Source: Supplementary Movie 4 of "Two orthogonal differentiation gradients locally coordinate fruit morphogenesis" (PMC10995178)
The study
The authors image the gynoecium (female organ of the flower) of Arabidopsis thaliana live at cellular resolution, segment and track surface cells in MorphoGraphX, and ask how growth and differentiation are distributed along the organ's axes, using mutants and chemical treatments.

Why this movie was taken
Wild-type flowers were treated for three days with 30 µM NPA, a polar auxin transport inhibitor, to disturb early tissue patterning. Imaging began one week after the last treatment, without NPA. The movie shows computed heat maps on the organ surface, not raw fluorescence. Left: area expansion, the growth of each cell between time points (0-100%, blue low, red high). Right: cell size (0-600 µm², dark small, yellow large), used as a sign of differentiation. Confocal stacks were taken every 24 h; intermediate frames are probably interpolated, and the series may combine two overlapping experiments (unsure). Printed clock 0 to 192 h. Scale bar 200 µm.

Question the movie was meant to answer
After NPA treatment, how do organ shape, cell growth and cell size change over time, and how do they vary across the organ?

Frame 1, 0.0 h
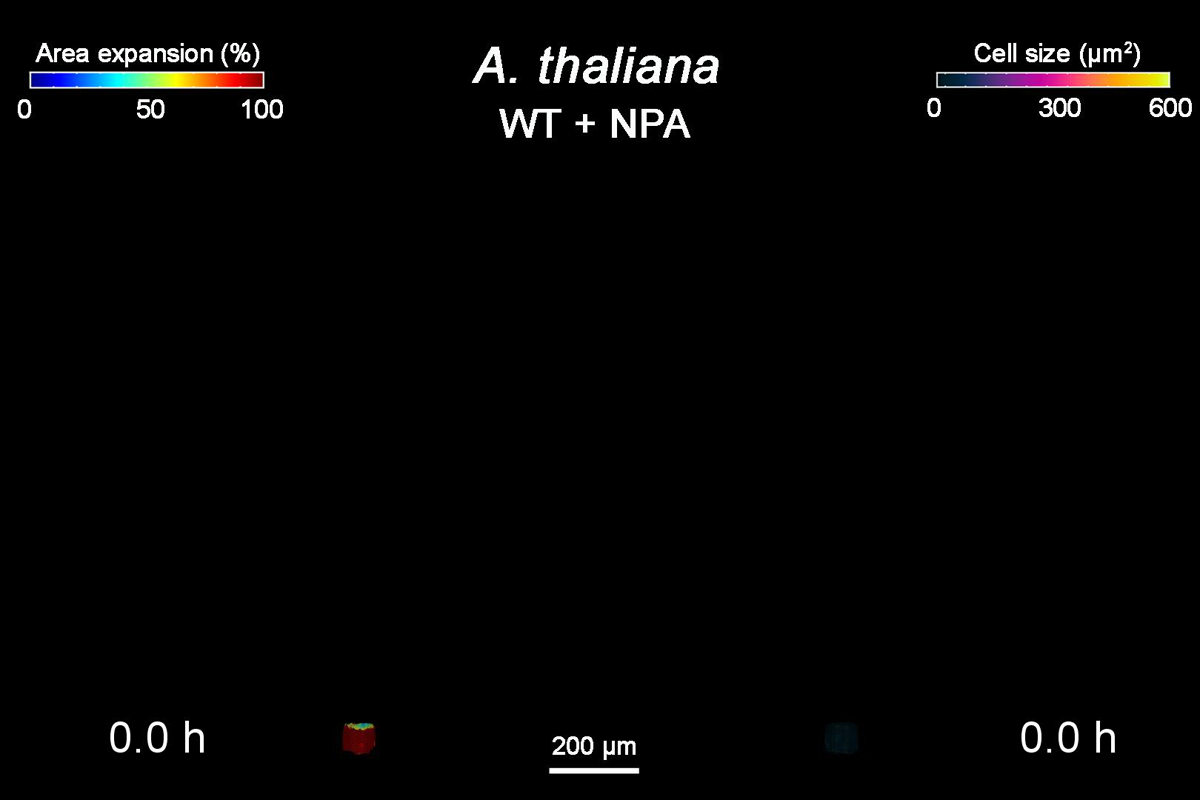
The Arabidopsis gynoecium forms from two fused carpels that rise from the floral meristem as a hollow tube. Along its length it normally patterns into stigma and style at the tip, an ovary of two valves separated by the replum, and a short basal gynophore. In other work, auxin made locally and moved by PIN exporters helps set these domains; NPA binds PINs and blocks export, and treated gynoecia often have a shortened ovary with enlarged style and gynophore. Here the drug was withdrawn a week before imaging, so the movie probes the lasting consequences of disturbed early patterning, probably not acute transport block.

The organ is now a young primordium, a squat stub roughly 70 µm wide and about as tall, with no distinguishable style, valves or gynophore. Nearly all its visible surface cells are set to about double their area or more per interval, at the top of the scale, while those along the apical rim grow at roughly half that rate. All cells are uniformly tiny, near the bottom of the size scale, as expected of undifferentiated tissue where division keeps pace with growth. The slower rim hints that the tip already behaves differently, before any size difference appears.

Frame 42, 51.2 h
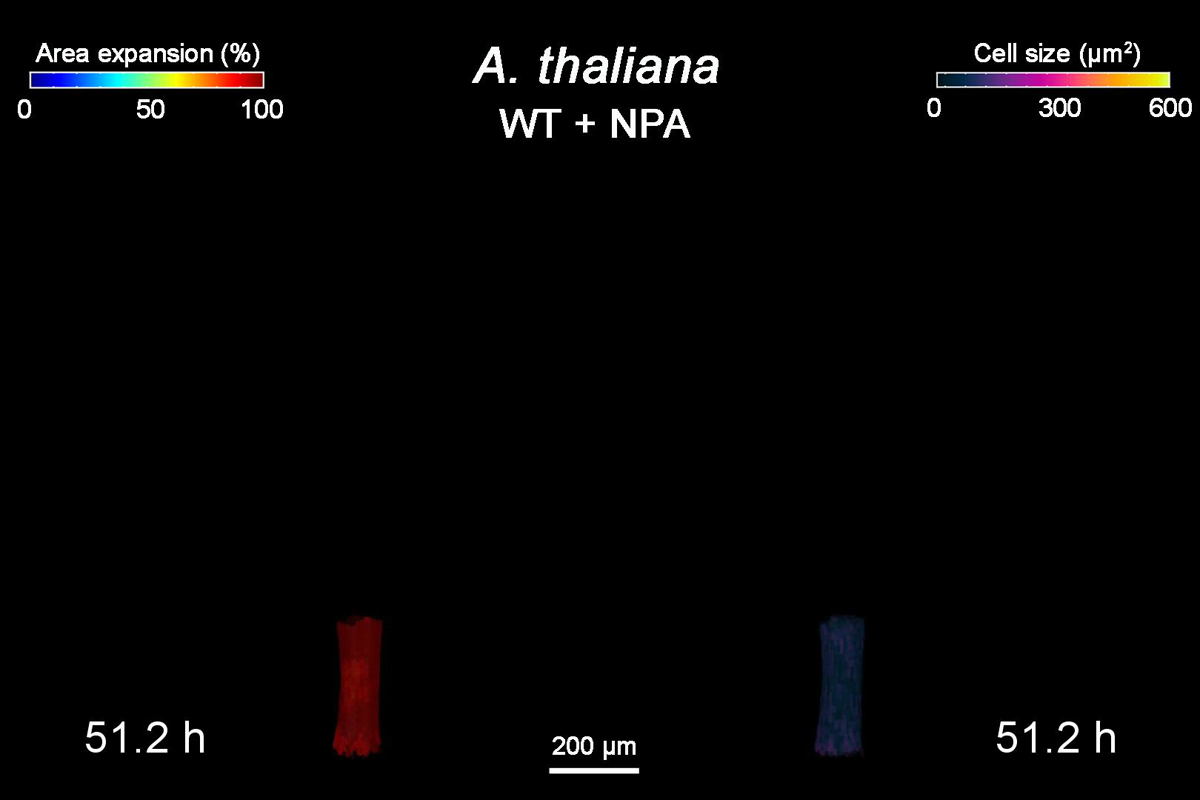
The gynoecium is now growing mainly along its long axis, turning the stub into a narrow tube: it lengthens more than fourfold, to about 310 µm, while its waist widens only by about a fifth and its tip by somewhat under half. Growth this directional probably reflects transversely aligned cellulose that lets walls yield lengthwise. Most cells still approach or exceed a doubling per interval, although patches at mid-length and near the base have dipped slightly below the top of the scale. The tube roughly doubles in length by 21 h and nearly doubles again by 43 h. It then enlarges more slowly than its cell rates predict, perhaps where two overlapping series are joined.

The surface has enlarged about sixfold, yet most cells remain at or below about 100 µm², so division must still supply much of the tissue. The somewhat larger cells lie in scattered lengthwise files and near the base, without a clear style, valve or gynophore boundary.

The slow rim of the first growth map is gone by 43 h, when rim cells also grow at the top of the scale. The lag may have been transient, but fading between maps hides when it ended. In the untreated series of the same study a slow rim is present at similar lengths and still at about 80 h, so it is not an effect of NPA by itself.

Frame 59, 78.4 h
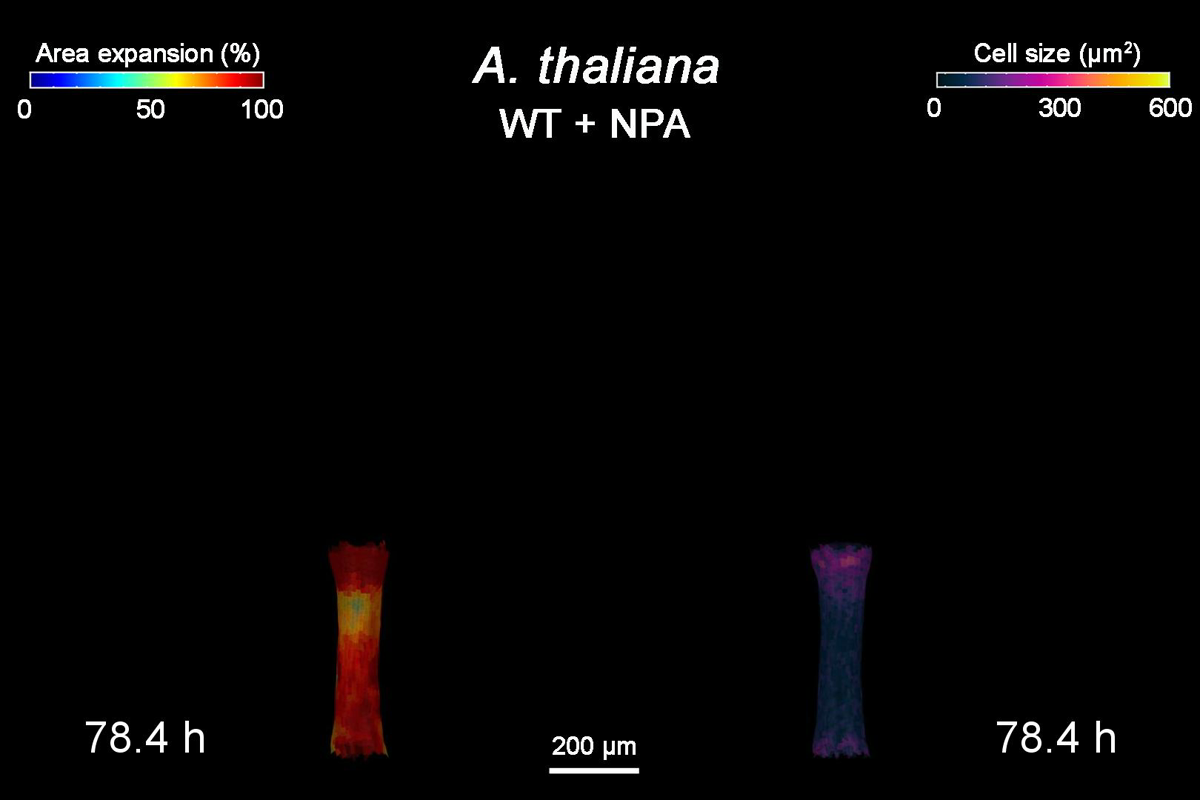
The gynoecium is now dividing into growth zones along its length. It lengthens about 1.5-fold, to roughly 470 µm, while its waist barely widens. Only the tip flares, from about 100 to 130 µm, so apical cells must now be growing in width as well.

Those apical cells still double or more per interval, but they also become larger: they are slightly larger than mid-body cells by about 66 h and reach roughly 150-250 µm² by 78 h. Expansion there has outpaced division, which probably marks the start of style differentiation. Cells at the base are also somewhat larger, mostly 100-150 µm², perhaps as early gynophore.

Just below the tip, a band now grows at only about 50-70%, lowest at its centre, while cells beneath it remain faster. Its cells stay mostly below 100 µm², so early enlargement does not explain the slowing. In the untreated series of the same study, a slow medial strip, probably the replum, runs nearly the whole length of the ovary between two faster valves by this organ length. Here the slow centre is confined to a short stretch, so the band may be a reduced ovary or replum territory, unless the visible face is lateral. It fades in gradually between recorded maps after about 66 h, so its onset cannot be dated.

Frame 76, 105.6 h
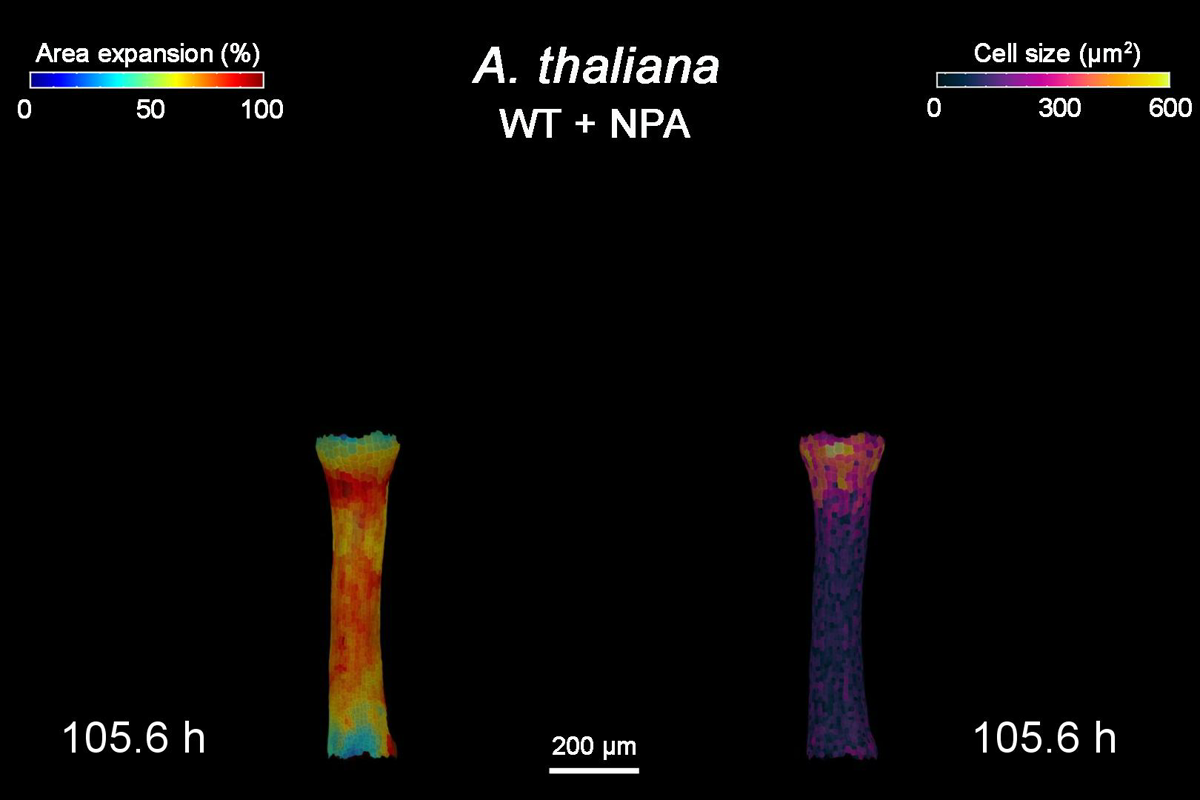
The apical cells are now leaving rapid growth as they become large, so differentiation is probably progressing from the tip downward. The map recorded near 88 h still shows them at or above a doubling; the present one shows roughly 40-50% at the rim and 60-70% just below. Meanwhile many reach about 250-450 µm², a few central ones more, and the tip flares to about 190 µm. Just beneath, cells of intermediate size remain near 90-100%, so the fastest growth sits at the transition between large and small cells. This fits developing style cells expanding with little division before growth declines. The untreated series of the same study shows the same order in its style, with a slow rim above a fast band, so the sequence itself does not require NPA.

The organ lengthens about 1.5-fold, to roughly 720 µm. Its mid-body eases to about 65-85%, but cells stay mostly below 150 µm², implying continued division. The earlier slow band recovers slightly and blends in, so it now looks transient, weakening the fixed-boundary reading. Most basal cells slow to about 30-50% without comparable enlargement, which weakens the early-gynophore reading. Intermediate frames only fade one map into the next, and each map describes growth over the preceding interval, so the slowing cannot be dated to an hour.

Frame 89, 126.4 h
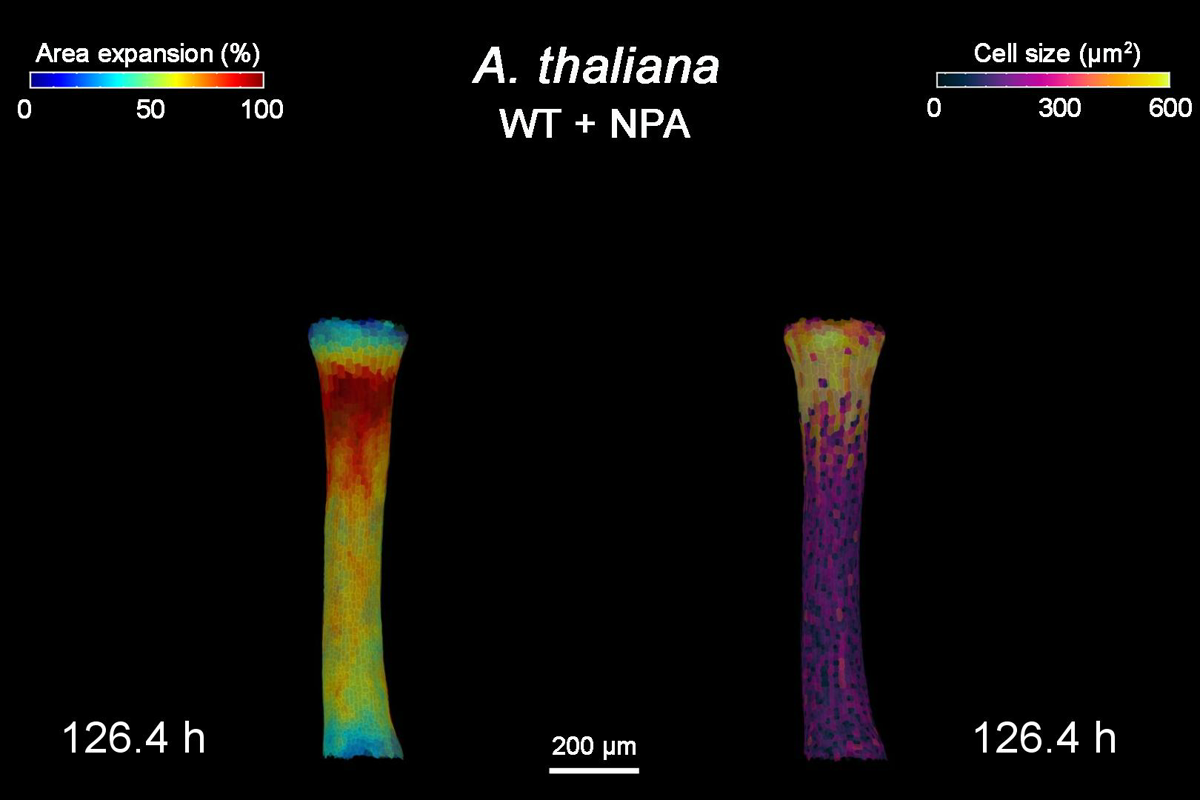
The wave of cell enlargement is now spreading down from the tip while growth fades behind it. Apical cells slow to about 20-45%, yet many already reach 400-600 µm², so they are probably nearing their final size. Beneath them, the zone growing near or above a doubling lengthens from roughly 80 to 150 µm and its upper edge shifts slightly away from the tip. Its own lengthwise stretching could account for most of that, so recruitment of further cells is possible but not required.

Within this zone, large cells grade into a ragged mosaic with small ones, so neighbours do not stop dividing in unison. Small cells isolated among large ones could be stomatal lineages, but identity is not shown.

The organ lengthens about 1.35-fold, to roughly 980 µm. Its mid-body slows to about 55-70% as cells enlarge modestly, suggesting that division is also declining there; the base stays slowest. The large-celled apical region has no sharp ovary boundary. Untreated organs in the same study do form one, where the style meets two valve tips in a V, so this fits an extended style or reduced valves after NPA.

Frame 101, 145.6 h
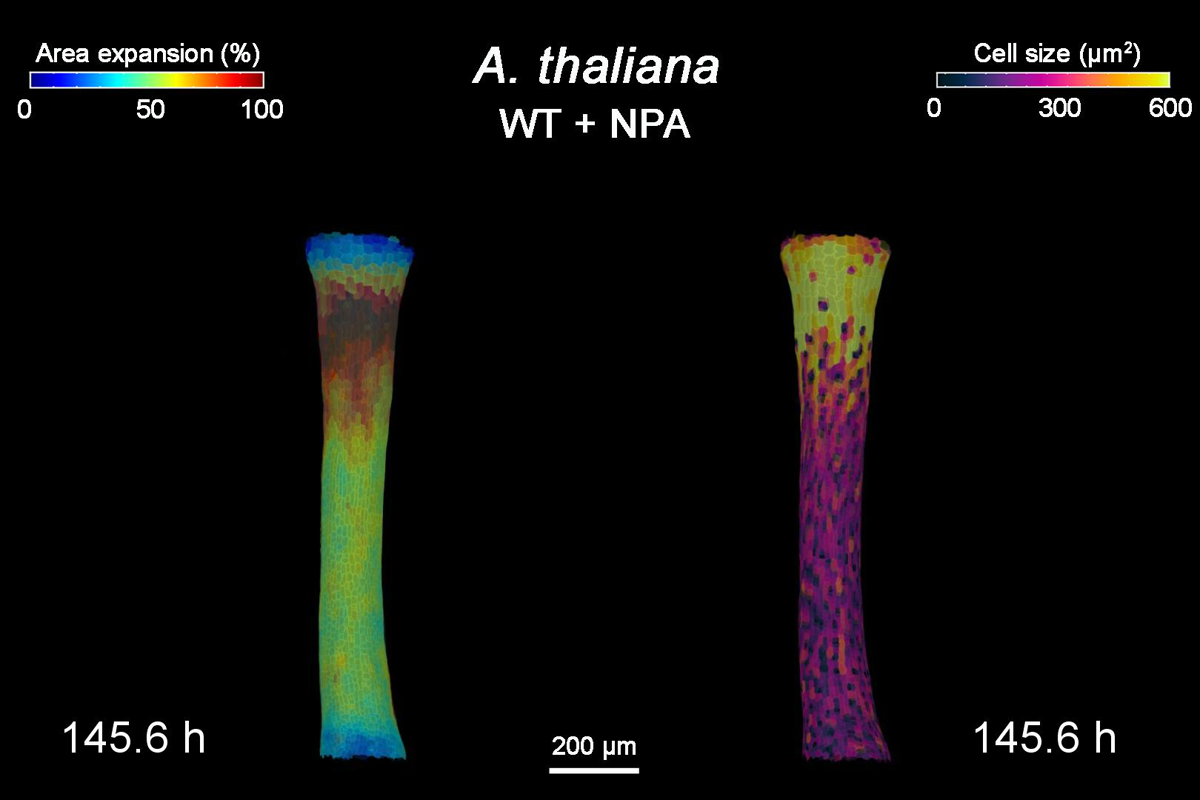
The gynoecium is slowing overall while its surface cells become more unequal in size. It lengthens about 1.2-fold, to roughly 1.18 mm, with the waist barely widening; elongation eases after the surface recorded near 134 h, although its abruptness may partly come from interpolation. Apical cells drop to about 15-35% and the base to 20-30%, consistent with both ends slowing ahead of the body. Nearly all apical cells below the rim reach or exceed 600 µm², while some rim cells stay at 200-400 µm².

The fast zone beneath the tip greys from about 134 h because two heat maps blend, so its current rate is unreadable; the blend means that the next recorded rate differs strongly.

Isolated small cells persist among the enlarged apical cells, so they are not simply late to enlarge. The mid-body slows to about 45-60% as many cells reach 150-250 µm² beside interspersed small ones. This broader mosaic strengthens the stomatal-lineage guess, with pavement-like cells expanding around small dividing cells, although no guard cells are resolved.

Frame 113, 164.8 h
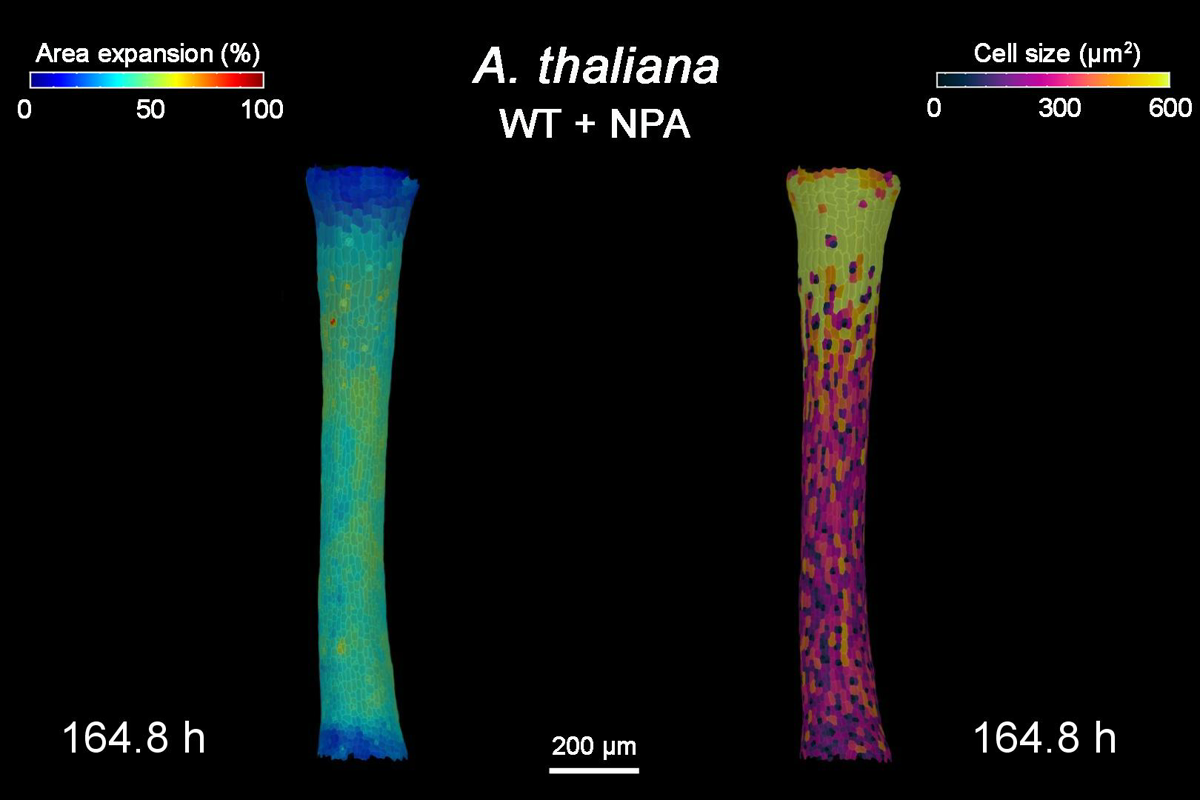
The gynoecium has now lost its subapical growth zone, and cell expansion is probably replacing division along most of the body. It lengthens about 1.13-fold, to roughly 1.32 mm, while the tip and waist widen only slightly. The zone beneath the tip, previously at or above a doubling, now grows at about 35-45%, similar to the mid-body's 35-50%. This confirms the slowdown suspected earlier, though blended maps hide its timing. Apical cells fall to about 5-20%. At the base only a short edge, roughly 70 µm long, slows to 10-25%, so the body between keeps most of the remaining growth.

Many mid-body cells reach 200-350 µm², and about a tenth approach or exceed 400 µm². That gain at least matches local surface growth, so few of these cells can still be dividing. The large-celled region extends modestly downward, partly by its own stretching.

Within the former fast zone, isolated cells still grow at about 55-75%, one near 90%, and seem to coincide with persistent small cells. Several of these sit beside neighbours of graded, intermediate size, the arrangement left by repeated asymmetric divisions in a stomatal lineage (PMC4066587). That makes stomatal identity likely, although no marker shows it.

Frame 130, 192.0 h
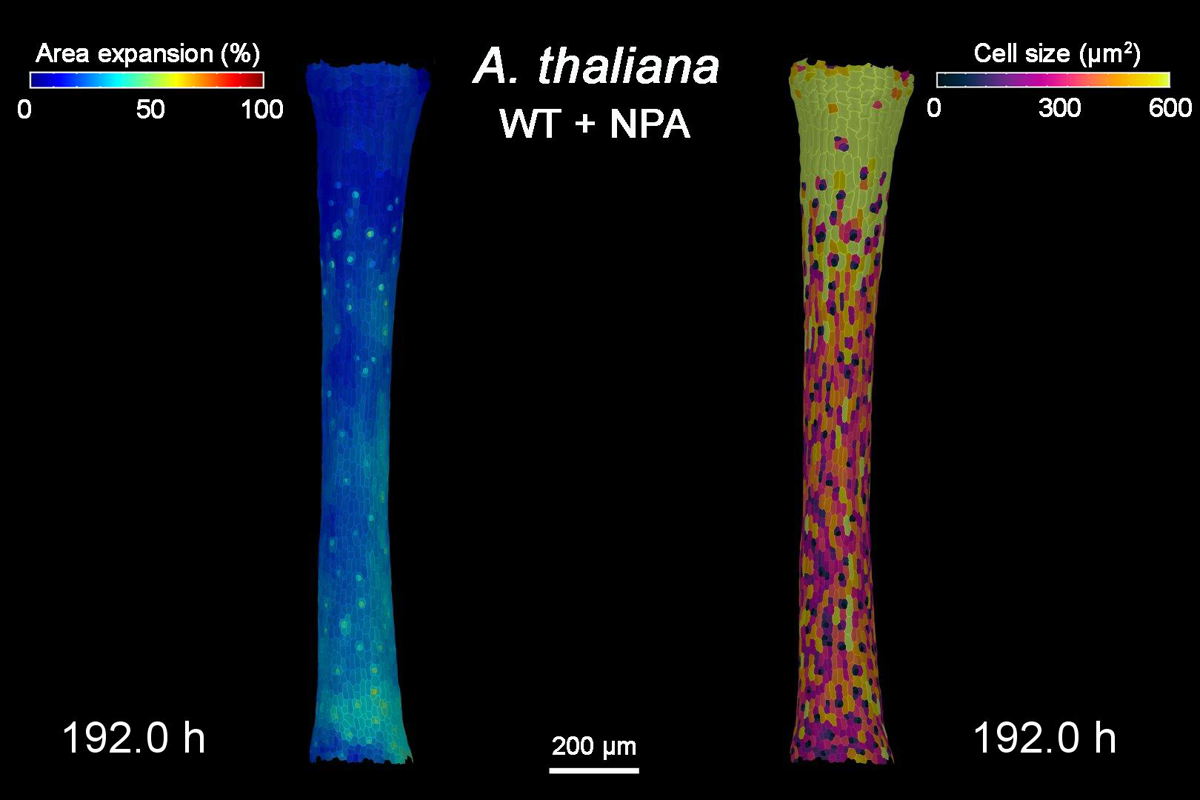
The gynoecium is now approaching growth arrest from the tip downward, with residual growth shifted into its lower body. It still lengthens about 1.18-fold, to roughly 1.57 mm, while the waist hardly widens. Apical cells have nearly stopped, at about 0-10%. Growth rises from 10-20% in the former fast zone to 20-30% at mid-body and 35-45% just above the base, with only a thin basal edge staying slow.

Mid-body cells now commonly reach 300-450 µm², some near 600. Their gain at least matches surface growth, so most have probably stopped dividing and are expanding. The large-celled apical region still grades into the body without a sharp style-ovary boundary.

Scattered cells grow at about 35-50%, well above their neighbours, mostly in the upper and middle body, and nearly all of them coincide with cells below 100 µm². Untreated valves in the same study show similar fast spots late in growth, while the replum strip shows almost none. This supports late-expanding stomatal lineages, probably maturing guard cells, though their identity is not shown.

In those untreated organs the tip also stops first, so downward arrest is not specific to NPA. What differs is that they have a slow replum strip between two valves and a V-shaped style base, and at similar length are more than twice as wide. The treated tube shows neither feature on its visible face, consistent with reduced valves, which NPA can cause (PMC4086399).

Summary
The gynoecium builds its shape by combining strongly directional growth with a switch from division to cell expansion that moves down from the tip. From 0 to about 51 h, a stub of tiny cells, mostly doubling in area or more per interval, becomes a narrow tube. Over the whole movie it lengthens from about 70 µm to 1.57 mm, while its waist only about doubles. Apical cells are slightly enlarged by about 66 h and flare the tip, and have slowed by about 106 h. By 126 h many measure 400-600 µm², above a fast zone growing near or above a doubling. That zone is lost by 165 h. Mid-body cells then enlarge to 300-450 µm² with probably little division, and by 192 h the tip has almost stopped while growth persists just above the base. Untreated organs in the same study also slow from the tip, but they form a slow medial replum strip between two valves and a V-shaped style base. The treated tube shows neither and is much narrower. Because NPA was withdrawn a week earlier, these differences probably reflect altered early patterning, although the movie does not show auxin or cell identity.

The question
The movie answers the descriptive question clearly. The organ becomes a long tube with a flared tip. Growth is almost uniformly high at 0 h, zoned by 78.4 h, and highest beneath the slowing tip at 126.4 h. By 192 h it is low overall, rising toward the lower body. Cell size increases from the tip downward (78.4, 126.4 and 145.6 h), ending as a gradient without a sharp style-ovary boundary. Compared with the untreated series, the lengthwise gradient persists after NPA, while the sideways contrast between valve and replum is largely missing. At about 1.4 mm an untreated organ is roughly 420 µm wide; this one is about 160 µm wide at 1.57 mm. One organ per condition and a possibly lateral view limit this comparison. Each map describes the preceding interval and fades into the next, so exact timing is hidden, and saturated scales hide the highest values. Around 43-66 h the outline grows less than its map predicts, perhaps at a join between two series.

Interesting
Scattered small cells outgrow their neighbours at 192 h; nearly all are below 100 µm², many beside neighbours of graded size. Untreated valves show similar spots. They are probably stomatal lineages whose guard cells mature late, and they suggest that much of the tube keeps a valve-like or mixed epidermis. I am fairly confident of the first point and less of the second; reporters such as SPCH, MUTE and FAMA, with lineage tracking, would test both.

A subapical band of small cells, slowest at its centre, appears in the growth map by 78 h, then blends in by 105.6 h. It could be a reduced ovary or replum territory, or an effect of joining overlapping experiments. Confidence is low; replicate organs, unblended time points and auxin or boundary reporters would separate these possibilities.

At 192 h one flank of the lower body grows somewhat faster than the other (about 30% against 23%), whereas untreated organs grow nearly symmetrically about the replum. This could reflect unequal remaining valve territory, since NPA can remove or reduce valves (PMC4086399), or simply viewing angle and surface projection. Confidence is low. Imaging both sides with valve and replum markers (FUL, RPL) in treated and untreated organs would test it, and would show whether the missing boundary reflects reduced ovary identity.

